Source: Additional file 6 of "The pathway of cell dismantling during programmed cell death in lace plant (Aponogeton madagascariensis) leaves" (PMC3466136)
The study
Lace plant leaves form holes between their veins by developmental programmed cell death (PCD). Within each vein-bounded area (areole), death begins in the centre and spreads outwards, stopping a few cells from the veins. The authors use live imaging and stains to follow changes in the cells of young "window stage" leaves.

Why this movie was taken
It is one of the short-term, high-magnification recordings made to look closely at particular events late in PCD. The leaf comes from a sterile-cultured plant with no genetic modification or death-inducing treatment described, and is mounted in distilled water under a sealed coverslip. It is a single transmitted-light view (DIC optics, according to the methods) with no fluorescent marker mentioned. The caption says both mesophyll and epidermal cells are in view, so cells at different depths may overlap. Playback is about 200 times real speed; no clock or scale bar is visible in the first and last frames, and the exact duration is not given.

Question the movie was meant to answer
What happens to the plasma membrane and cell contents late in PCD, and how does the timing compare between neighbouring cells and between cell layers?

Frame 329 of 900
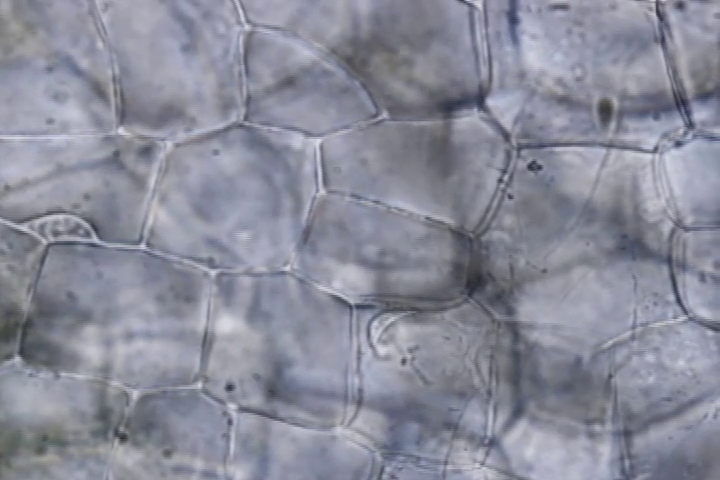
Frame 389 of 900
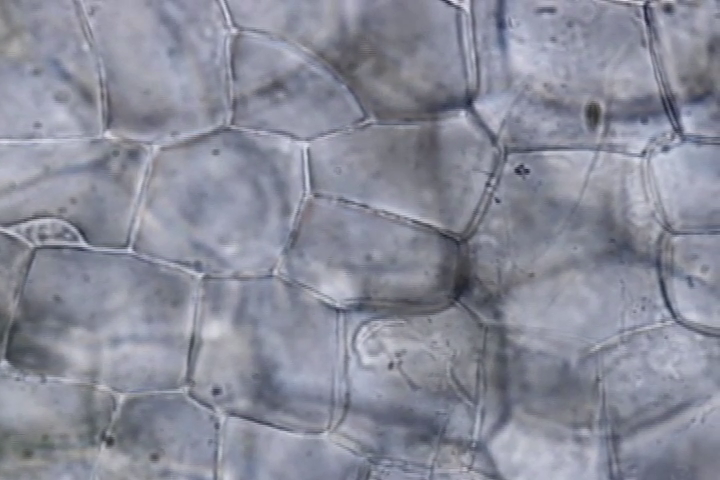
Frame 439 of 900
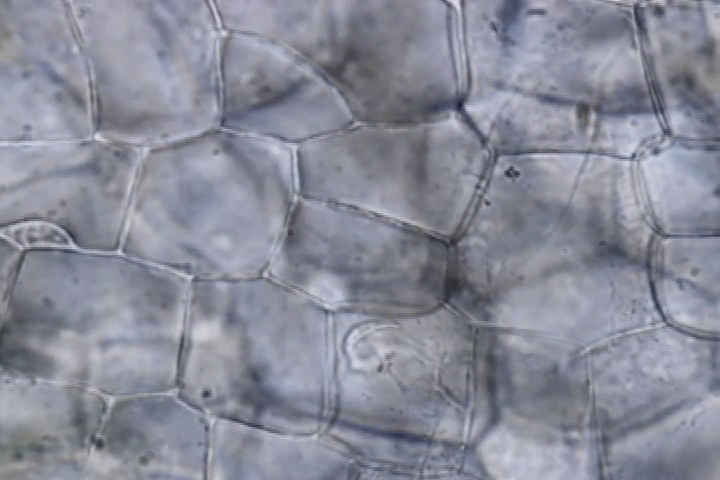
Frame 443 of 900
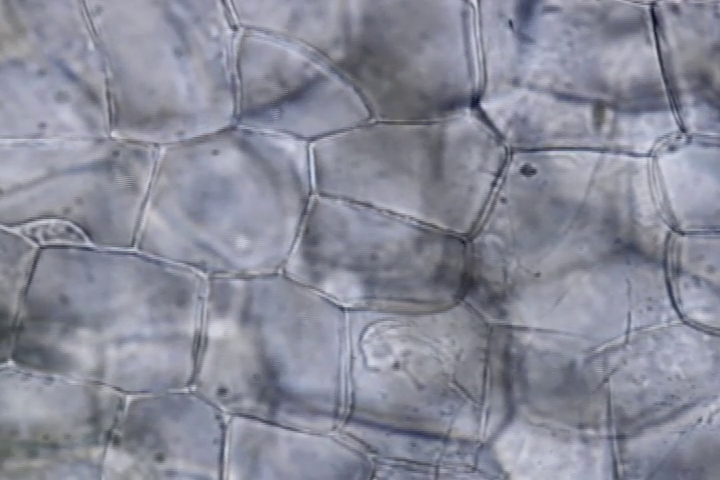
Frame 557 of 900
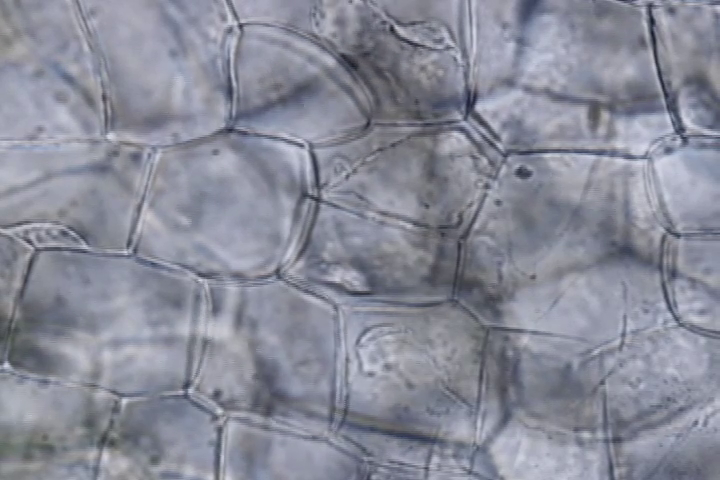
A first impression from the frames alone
A stalled vacuolar body predicts turgor loss 20-45 frames ahead in three cells. Seen in frames, as recorded in the notes: the wandering body stops at about 405, 471 and 511, and wall relaxation follows at about 449, 515 and 533. Bodies in cells that stay turgid keep moving. The body in the rounded cell is also nearly at rest about 10 frames before that cell fails. If stilling marks tonoplast failure (inference), pressure is held for a while after the vacuole opens. That is unexpected if the tonoplast break itself abolishes turgor, and points to plasma membrane leakage as a separate later step. Alternatively the vacuole gels or the body sticks to the lining before any rupture.

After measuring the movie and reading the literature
Vacuole clumps stop moving before cells go slack
In 6 of 6 scorable dying lace plant leaf cells in one movie, the jiggling clump of organelles in the vacuole came to rest about 10 to 50 video frames before the cell walls slackened, an order the paper already describes; the one labelled cell checked in a second movie appeared to go the other way.

Which membrane fails when cannot be tested here, because the movie has no membrane marker or dye. The one repeat that could be scored, the labelled cell in S4.mov, appears to run the other way: its walls relax at about 1591 while the clump moves until about 1633-1641. Overlapping cell layers make that case uncertain, but the order cannot be called general.

Within this movie the order is seen in 6 of 6 scored cells. Each dying cell carries a clump of organelles that jitters in its vacuole and appears as a bright spot in frame differences. In the central cell the spot disappears between frames 399 and 407, and the walls snap at 451-453. In the cell above, motion ends near 461; walls creep from about 491 and step at 509-517. In the rounded cell the clump moves until about 583 and the walls step at 601-603. Three other cells are softer: the top cell fades at 479-499 before 531-535, the wedge at 565-593 before 607-609, and the cell below the rounded one is at rest from about 529-537 before 555-557. The delays span about 10-50 frames, or roughly 1-6 minutes if the file plays at 30 frames per second.

The evidence has limits. A strict automatic criterion finds a sustained stop in only two cells and a brief one in a third. Three comparison cells never go quiet, but the top cell did so at frames 3-21 and recovered. Two further collapsing cells could not be scored.

The cause is inferred. The lining of the central cell changes at frame 427, after the stop, whereas in the rounded cell the two coincide. Tonoplast failure, gelling or capture of the clump remain open. Turgor outlasting a broken tonoplast would not be surprising, since pressure is borne across the plasma membrane (established knowledge).

The source paper, the nearest known work, already states that aggregates stop after tonoplast rupture and that plasma-membrane collapse follows; Figure 8, the only figure I viewed, draws this. What is left is the cell-by-cell delay and the taut walls during it: a small refinement, from one movie. Tonoplast and plasma-membrane markers with an impermeant dye would decide the cause.

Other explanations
1. Stilling before tonoplast rupture (vacuole gels, or body sticks to the lining), about 25%. For: A's lining changes only at 427, after the stop at 405. Against: stop and interior change coincide in E. 2 cells examined, split 1 to 1; no viscosity or membrane test was possible.

2. Body leaves focus rather than stopping, about 10% as the whole cause. For: C and D fade and are dim; C went quiet at 3-21 and recovered. Against: A's stop is sharp, H's body is visible and static, and comparison cells keep moving. It probably blurs the timing of C and D.

3. Body in one layer paired with walls of another, about 10%. For: both layers are in view by the caption; S4 shows the ambiguity. Against: stops and wall steps fall within the same outline in A, B and E. Not tested by focus stacks.

4. Registration or frame artefact, under 5%. Against: the wall steps scored do not coincide with the field jumps; comparison cells do not go quiet.

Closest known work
PMC3466136 (source, opened): nearest. Same order: aggregate stops, then PM collapses. Left as new: only the cell-by-cell delay (about 10-50 frames, 6 cells, one movie) and that walls stay stretched while the body is still.

PMC4302576 (opened as passages): same laboratory; aggregates, vacuole swelling and tonoplast collapse in induced and developmental death; tonoplast collapse and PM retraction simultaneous after heat shock. No aggregate-stop timing in the passages read.

PMC6817616 (opened as passages): vacuolar aggregates under autophagy modulation, death scored by collapsed PMs. No stop-to-collapse timing in the passages read.

PMC4694143 (opened as passages): infected rice cells, vacuole shrinks 2-3 h before collapse, with a tonoplast marker. Different trigger and no particle timing.

PMC7604285 (opened, one passage): vacuolar collapse and cell shrinkage reduced by anion channel blockers. No particle timing.

PMC3017784 and PMC5357506: search listing only, not opened.

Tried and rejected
A strict 30% threshold as the only stop test: sustained only in A and B, brief in H, absent in C, D and E before failure. S5 as a replicate: no trackable body. S4 as a replicate: 1 of 1 labelled cell appears reversed, layers uncertain. K: no body detected before collapse. F: not scored. Minutes: frame rate not verified, so times are conditional.

